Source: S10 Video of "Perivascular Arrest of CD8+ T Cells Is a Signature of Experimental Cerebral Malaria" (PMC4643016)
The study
The authors use two-photon microscopy through the thinned skull of living, anaesthetised mice to film T cells in the brain coverings (meninges) during infection with Plasmodium berghei strains that do or do not cause experimental cerebral malaria, and compare how the cells behave.

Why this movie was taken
It is a close-up, cropped 3D view from a C57BL/6-background dual-reporter mouse (hCD2-DsRed x CX3CR1-GFP) infected with P. berghei ANKA, the strain that causes the disease; the matching figure was imaged on day 7 after infection. Red: DsRed T cells. Green: CX3CR1-GFP cells (GFP is expressed by subsets of monocytes, macrophages and dendritic cells, and by all microglia). The parasites used also carry GFP, so infected red blood cells can appear green too. Cyan: blood vessels, labelled by injected Qtracker quantum dots. Single panel inside a 3D bounding box; z step 2 µm; the printed clock runs from 0 to about 17 min 12 s. Scale bar 7 µm.

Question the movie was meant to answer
How do T cells and CX3CR1-GFP cells behave relative to each other over time, do they touch, and if so for how long?

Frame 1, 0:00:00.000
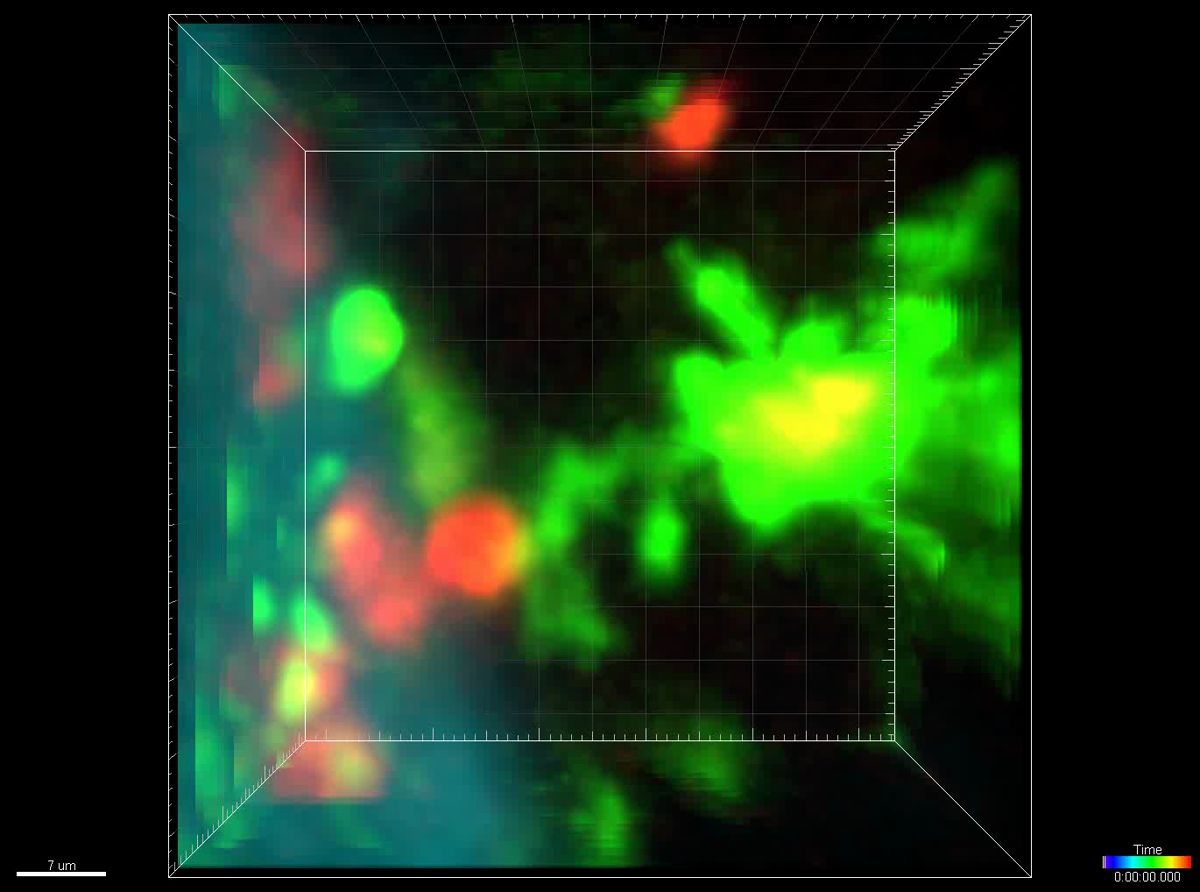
In the infected meninges, T cells have gathered beside a blood vessel, within reach of resident and recruited myeloid cells that could present parasite antigen. In this system, CX3CR1-GFP macrophages, dendritic cells and monocytes sample their surroundings, and T cells crawl over them, stopping when their receptors recognise peptide on MHC. In experimental cerebral malaria, CD8 T cells drive pathology; brain endothelium and a leukocyte fraction that includes perivascular macrophages, but not microglia, were found to cross-present parasite antigen (PMC4457820), so the vessel wall is a possible partner too. The movie asks whether contacts with the GFP cells are brief scans or lasting engagements.

At the start, several DsRed T cells lie along or over the Qtracker-filled vessel; one still cannot say which are inside it. A compact, rounded T cell about 7 µm across sits just off its edge, its far side abutting a thin GFP process that appears to lead back to a large, branched cell, probably a meningeal macrophage or dendritic cell. Marker overlap at that border suggests touch, but signal blurred in depth could mimic it. A fainter, elongated GFP cell or process approaches the same T cell from another side; it carries some signal in the DsRed channel itself, perhaps autofluorescence or ingested material, so overlap there is weaker evidence of touch. The smooth, round GFP cell by the vessel is probably a monocyte, whereas the smallest GFP bodies there could be infected red cells or cell fragments. Contact duration and movement remain unknown.

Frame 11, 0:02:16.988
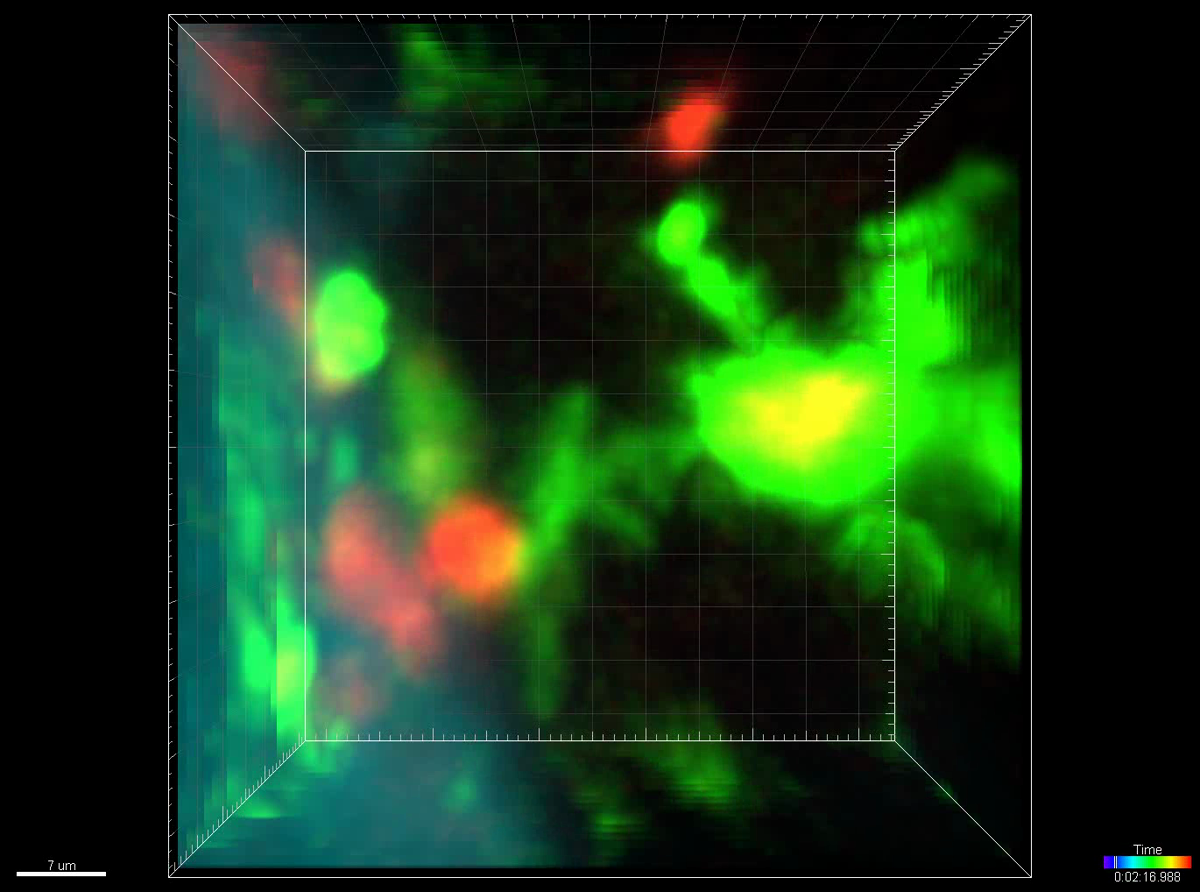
The T cell beside the vessel is holding its position against the CX3CR1-GFP process, so this already looks more like arrest than a passing scan. T cells migrating through tissue commonly cover 5-10 µm a minute, yet this one moves less than its own diameter in over two minutes. The contact is not constant: marker overlap weakens by 0:54, then is strongest from 1:22 to 2:03, when the T cell stretches toward the process before rounding up again. Probably its actin cortex is pushing and adhesions are holding; T-cell receptor engagement could stop it, but this movie does not report signalling.

The myeloid cell stays anchored while its arms remodel: the branch at the T cell thins and forks, short protrusions retract, and another arm lengthens and gains a bulbous tip, consistent with surveillance. The small GFP body near the contacting arm briefly joins it, so it may have been a branch tip.

A fainter, elongated T cell slides along the vessel from about 1:22 and by 1:49-2:03 reaches the round GFP cell and begins to overlap it, a crawling cell meeting a possible partner. Inside the vessel, GFP bodies appear and vanish within seconds, as expected for cells carried by blood. The DsRed bodies over the vessel farthest downstream of this group at 0:00 are also gone by 0:13, so some of those T cells were probably circulating.

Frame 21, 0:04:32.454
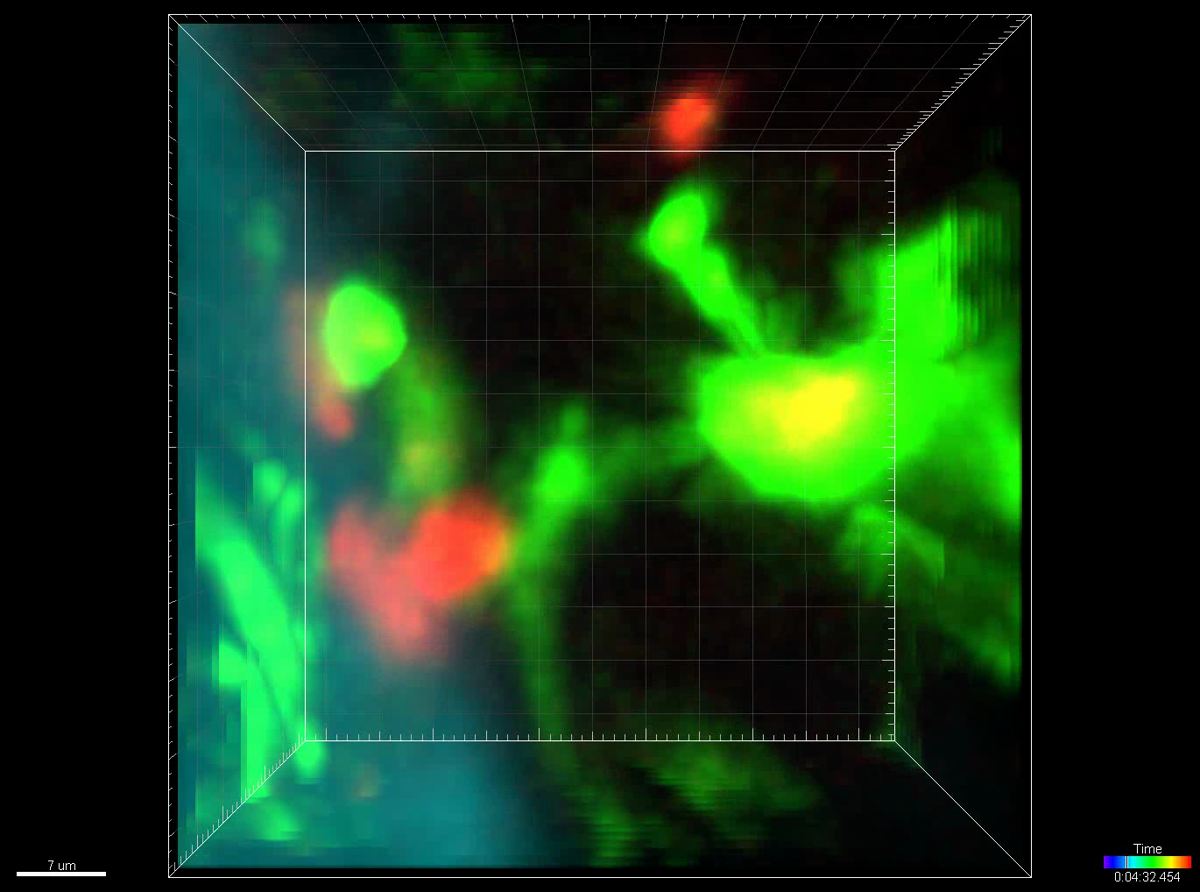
The T cell keeps its contact with the CX3CR1-GFP process, now for at least four and a half minutes, which strengthens the case for arrest over scanning. It still reshapes, lengthening at about 3:24, rounding again and then broadening by 4:32, while marker overlap stays on the process-facing side. On its other flank a narrow dark gap opens to the elongated GFP cell from about 2:43 to 4:05, so in this interval the arm, or the vessel wall nearby, is the likelier anchor. A dimmer T cell on its vessel side also stays close.

The myeloid arm remodels around a preserved contact: the forks at its bend resolve into a thicker, curved process by 2:57, then the stretch beyond the T cell thins while the bend swells, perhaps as cytoplasm redistributes. Its other arm holds its bulbous tip about 2 µm short of another stationary T cell, without clear contact.

The round GFP cell barely shifts, so it is not patrolling now. The T cell that slid up to it still overlaps it, for about two and a half minutes so far, and by 4:32 its leading end emerges on the far side; this is a slower encounter than a passing touch, although the two could lie at different depths. A large GFP body in the vessel at 4:05 is gone soon after, consistent with passage in blood.

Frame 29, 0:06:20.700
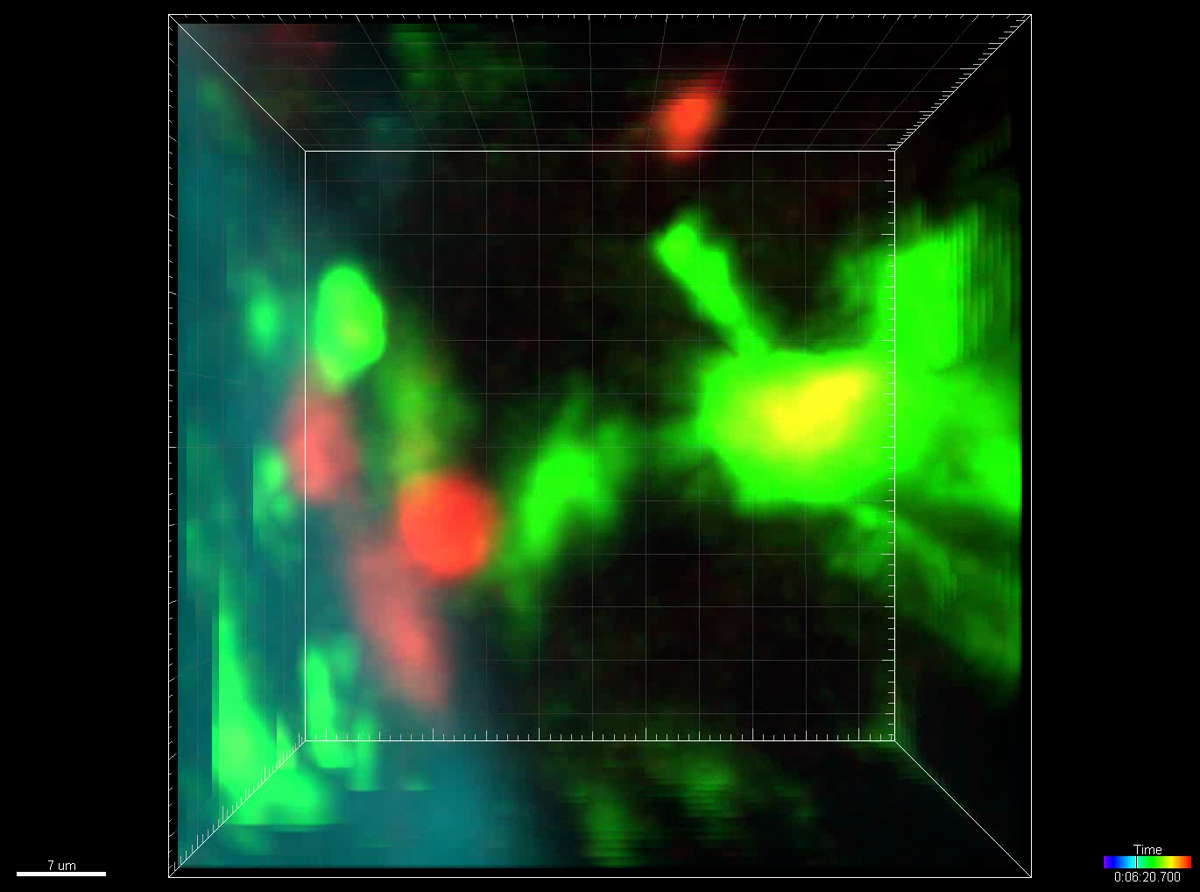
The myeloid arm is withdrawing from the arrested T cell, so the myeloid side seems to be loosening this contact. Its stretch beyond the T cell fades from about 5:26 and is mostly gone by 6:20, while the bend thickens and sprouts short protrusions. Retraction, probably by actin disassembly and myosin pulling, would return cytoplasm there, although tilting out of the imaged depth could also dim it. The sister arm also starts to shorten, by 2-3 µm.

The T cell rounds up and moves about 2 µm, toward the elongated GFP cell. Marker overlap with the arm shrinks to a faint bridge or none by 6:20, so close contact lasted roughly six minutes. Overlap on the opposite flank grows instead, closing the earlier gap, so the elongated cell could now be helping to hold it, as could the vessel wall.

The crawling T cell draws out from behind the round GFP cell by 5:53, after about four minutes of overlap, and continues along the vessel: it paused or slowed there and then left. The dimmer T cell also elongates along the vessel, as a polarised, crawling cell would. The GFP body overlapping the emerging cell at 6:07 is gone by 6:20, so that was no lasting contact.

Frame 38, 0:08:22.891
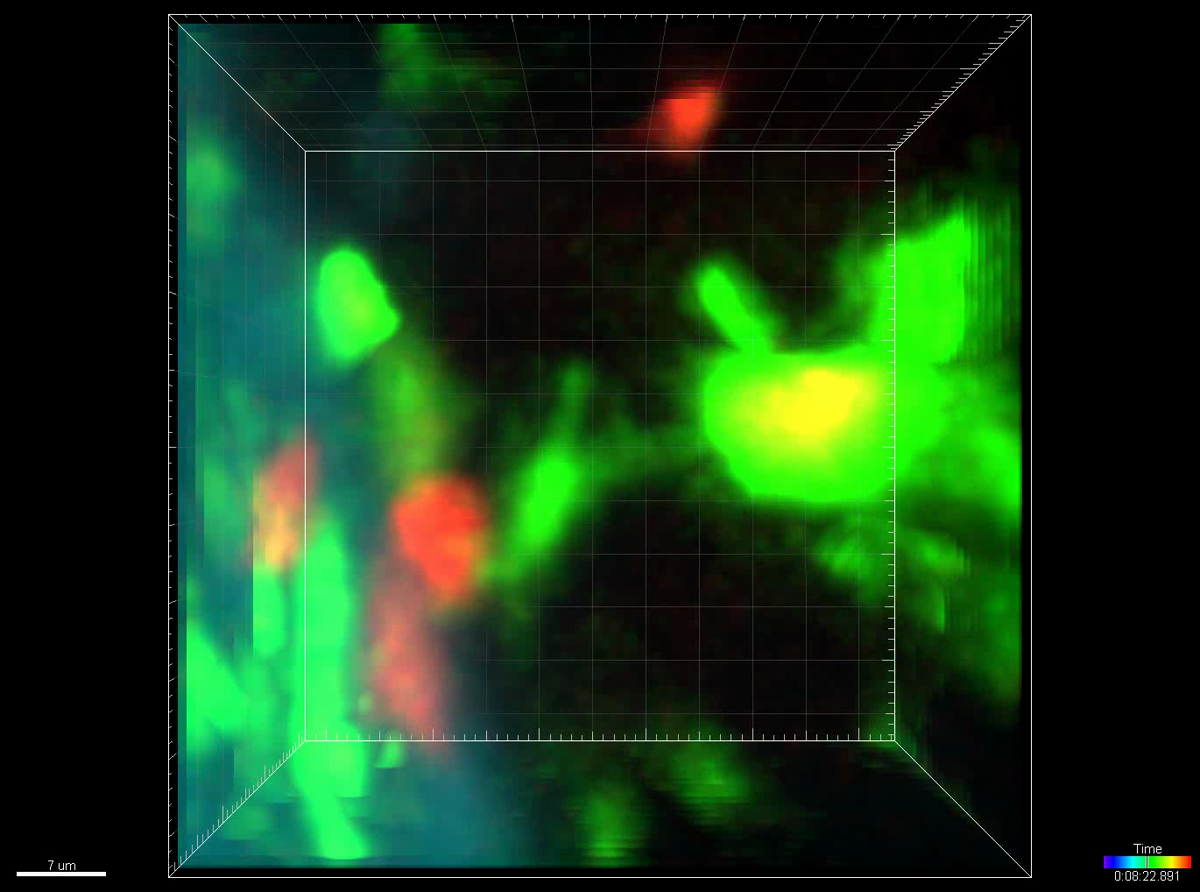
The myeloid cell renews its touch on the arrested T cell after one more loosening. The gap on the arm side is widest at about 7:28, with no marker overlap; overlap then returns from 7:55 as the T cell lengthens toward that side, and by 8:22 the thin process angles in against the T cell's lower flank. The T cell barely travels. Brief loosening and re-touching would fit a T cell held by adhesion while both cells' actin keeps remodelling. The process beyond the T cell is visible again from about 6:47 and shortens after 7:42, so the arm can regrow without touching. The elongated GFP cell still borders the T cell's other flank.

The myeloid cell's other arm keeps retracting, about 4 µm in this interval, half of it between 7:15 and 7:42, away from a stationary T cell it never clearly touched. Arms are thus controlled locally, and perhaps contact stabilises one.

The T cell on the vessel keeps crawling, about 5 µm in two minutes. GFP bodies overlap it only fleetingly. The long GFP streaks at 7:42 and 8:22 are probably blood-borne cells smeared by scanning.

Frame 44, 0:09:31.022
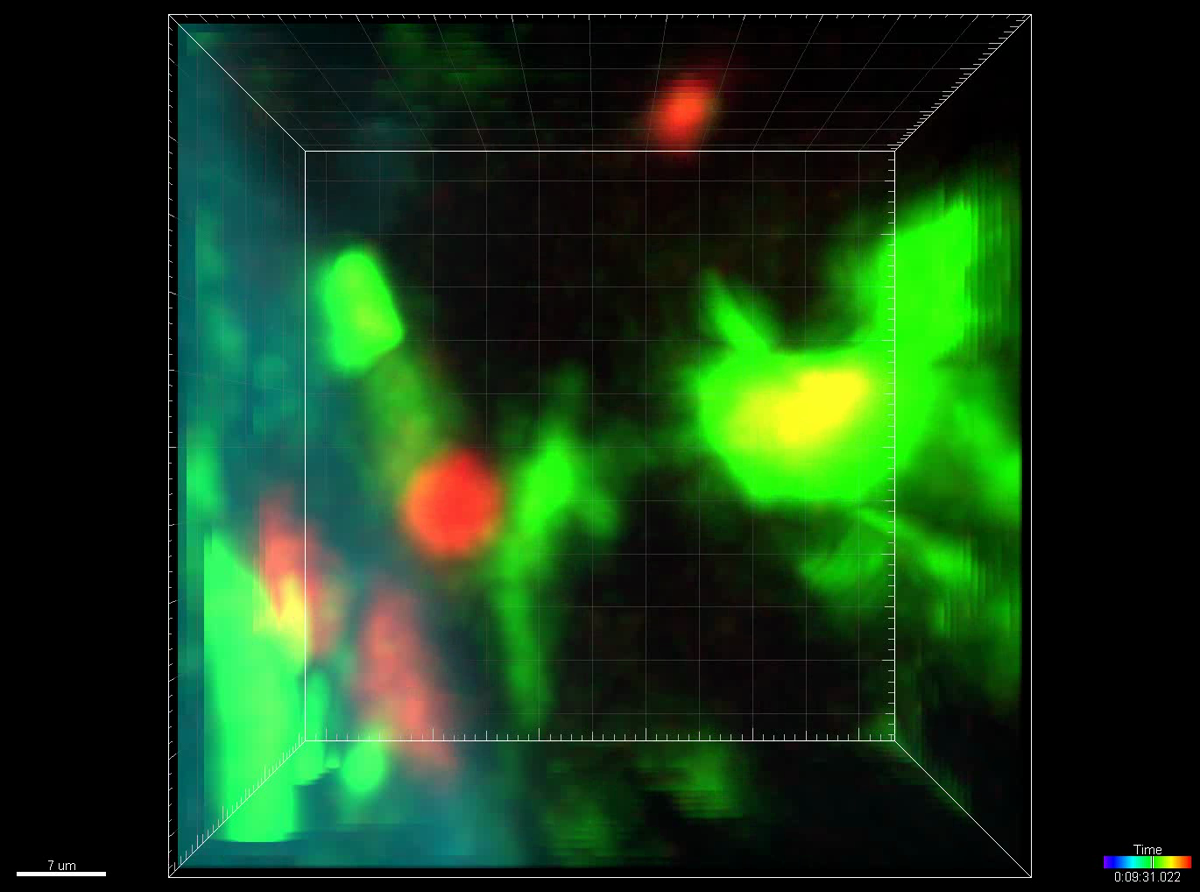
The myeloid arm and the arrested T cell tighten their contact, then part again at the very end. Marker overlap at the T cell's lower flank grows through 8:36-9:17, the closest apposition since the first minutes, as the T cell rounds from its elongated shape and shifts 2-3 µm toward the elongated GFP cell; at 9:31 only a narrow dark gap or near-touch is left. With the earlier loosening, this suggests one long encounter made of repeated touches. Overlap with the elongated GFP cell also rises, so that cell may help to retain it.

The arm's thin process lengthens by roughly 10 µm past the T cell, mostly before 9:03, then stalls. That outpaces the 1-3 µm a minute measured for microglial processes moving toward damage (PMC6513965), so cytoplasm refilling an existing thin process, or a tilt into the imaged depth, may contribute. By 9:17 the bend sprouts a side branch away from the T cell, while the other arm thins to a taper.

The T cell on the vessel crawls another 5-6 µm, now faster. GFP bodies overlap it only intermittently, so they are probably passing in blood.

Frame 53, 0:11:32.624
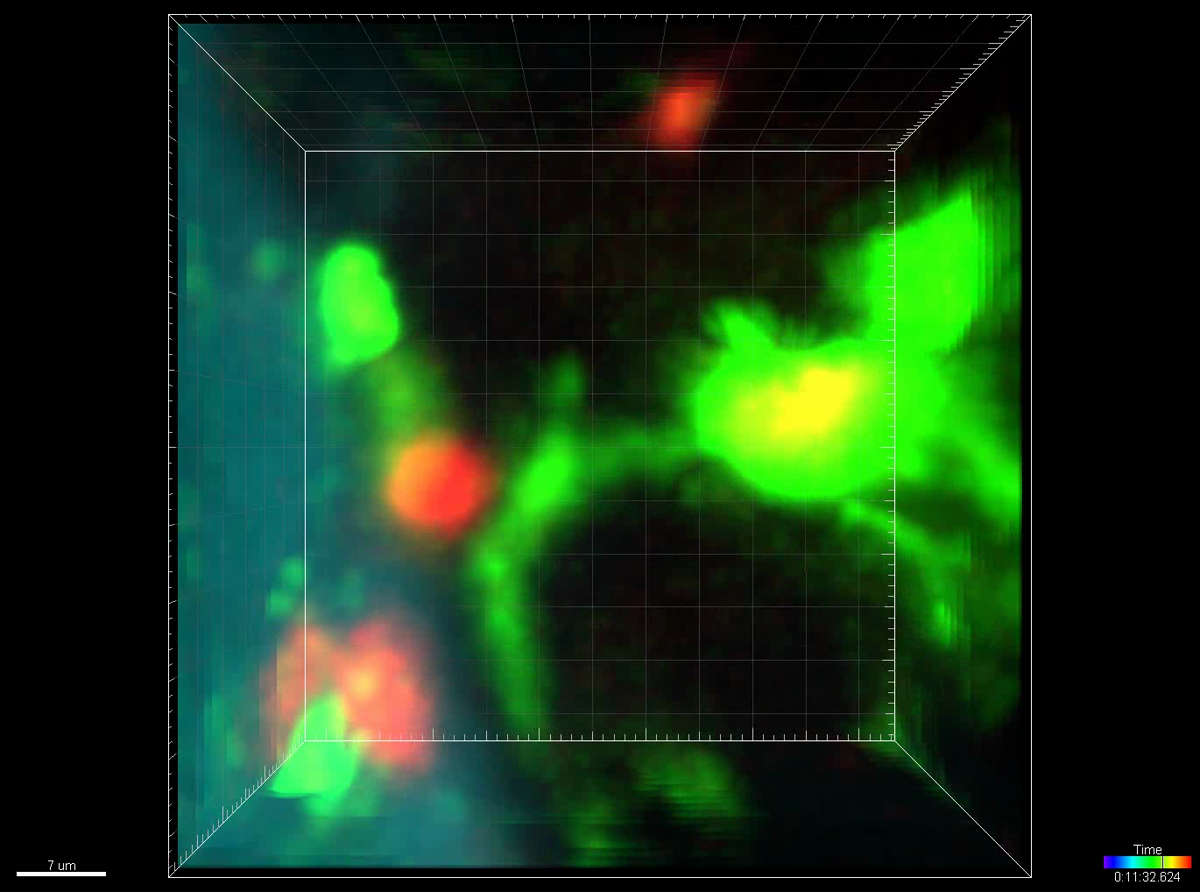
The T cell works its way onto the elongated GFP cell. It stays round and moves only about 2 µm in this interval, but this continues a slow creep that since about 5:00 has brought it 3-4 µm closer to the round and elongated GFP cells, much slower than ordinary crawling. From about 9:44, and strongly by 11:32, marker overlap spreads over the facing flank as the two come to lie over one another; how firmly they touch is uncertain, because depth and the elongated cell's own signal in the DsRed channel both add to overlap. Adhesion to that cell, or to the vessel wall beside it, could explain why the T cell remains after losing the arm.

The myeloid arm keeps probing: its process beyond the T cell fades, then from 10:25 a short branch reaches toward the T cell's lower edge and touches or nearly touches it until 10:52. By 11:32 the process is one smooth curve with a clear narrow gap. The stretch joining it to the branched cell brightens into a continuous bridge, supporting my reading that the arm belongs to that cell. The sister arm has by now withdrawn almost to the cell body.

On the vessel, the crawling T cell travels roughly 8 µm and draws alongside the elongated one, which shortens and broadens, perhaps as it slows. Most GFP bodies crossing them still come and go.

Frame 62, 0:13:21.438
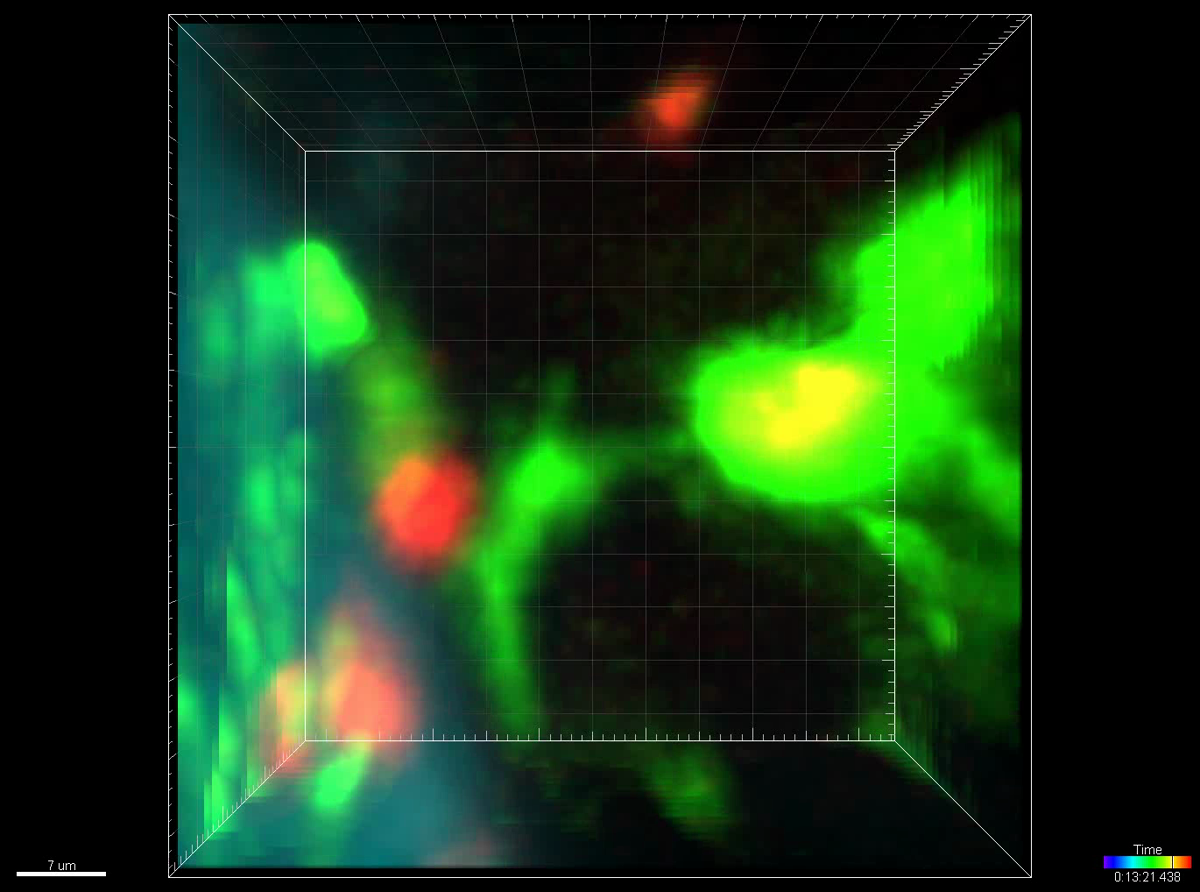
The T cell remains arrested between its two partners, and the myeloid arm repeats its probing, which strengthens the reading of one long encounter renewed by brief touches. From about 11:59 the process beyond the T cell shortens while a branch forks toward the T cell's lower edge, meeting or nearly meeting it around 12:13-12:26. By 12:53 the branch is gone and the long process has returned. This exchange is probably actin-driven, with cytoplasm shunted between branches. The T cell drifts only about 2 µm, and its overlap with the elongated GFP cell persists on the facing flank.

On the vessel, the crawling T cell has nearly stopped beside its neighbour, though one of the pair extends a tapered protrusion by 12:53. A small GFP body stays at their edge from 11:59 to 13:21, so not every GFP body there is merely passing; an adherent monocyte or infected red cell are possibilities. Many other GFP bodies now crowd the vessel, changing between frames, as expected if blood brings more labelled cells or slows. The round GFP cell shifts 2-3 µm toward the vessel.

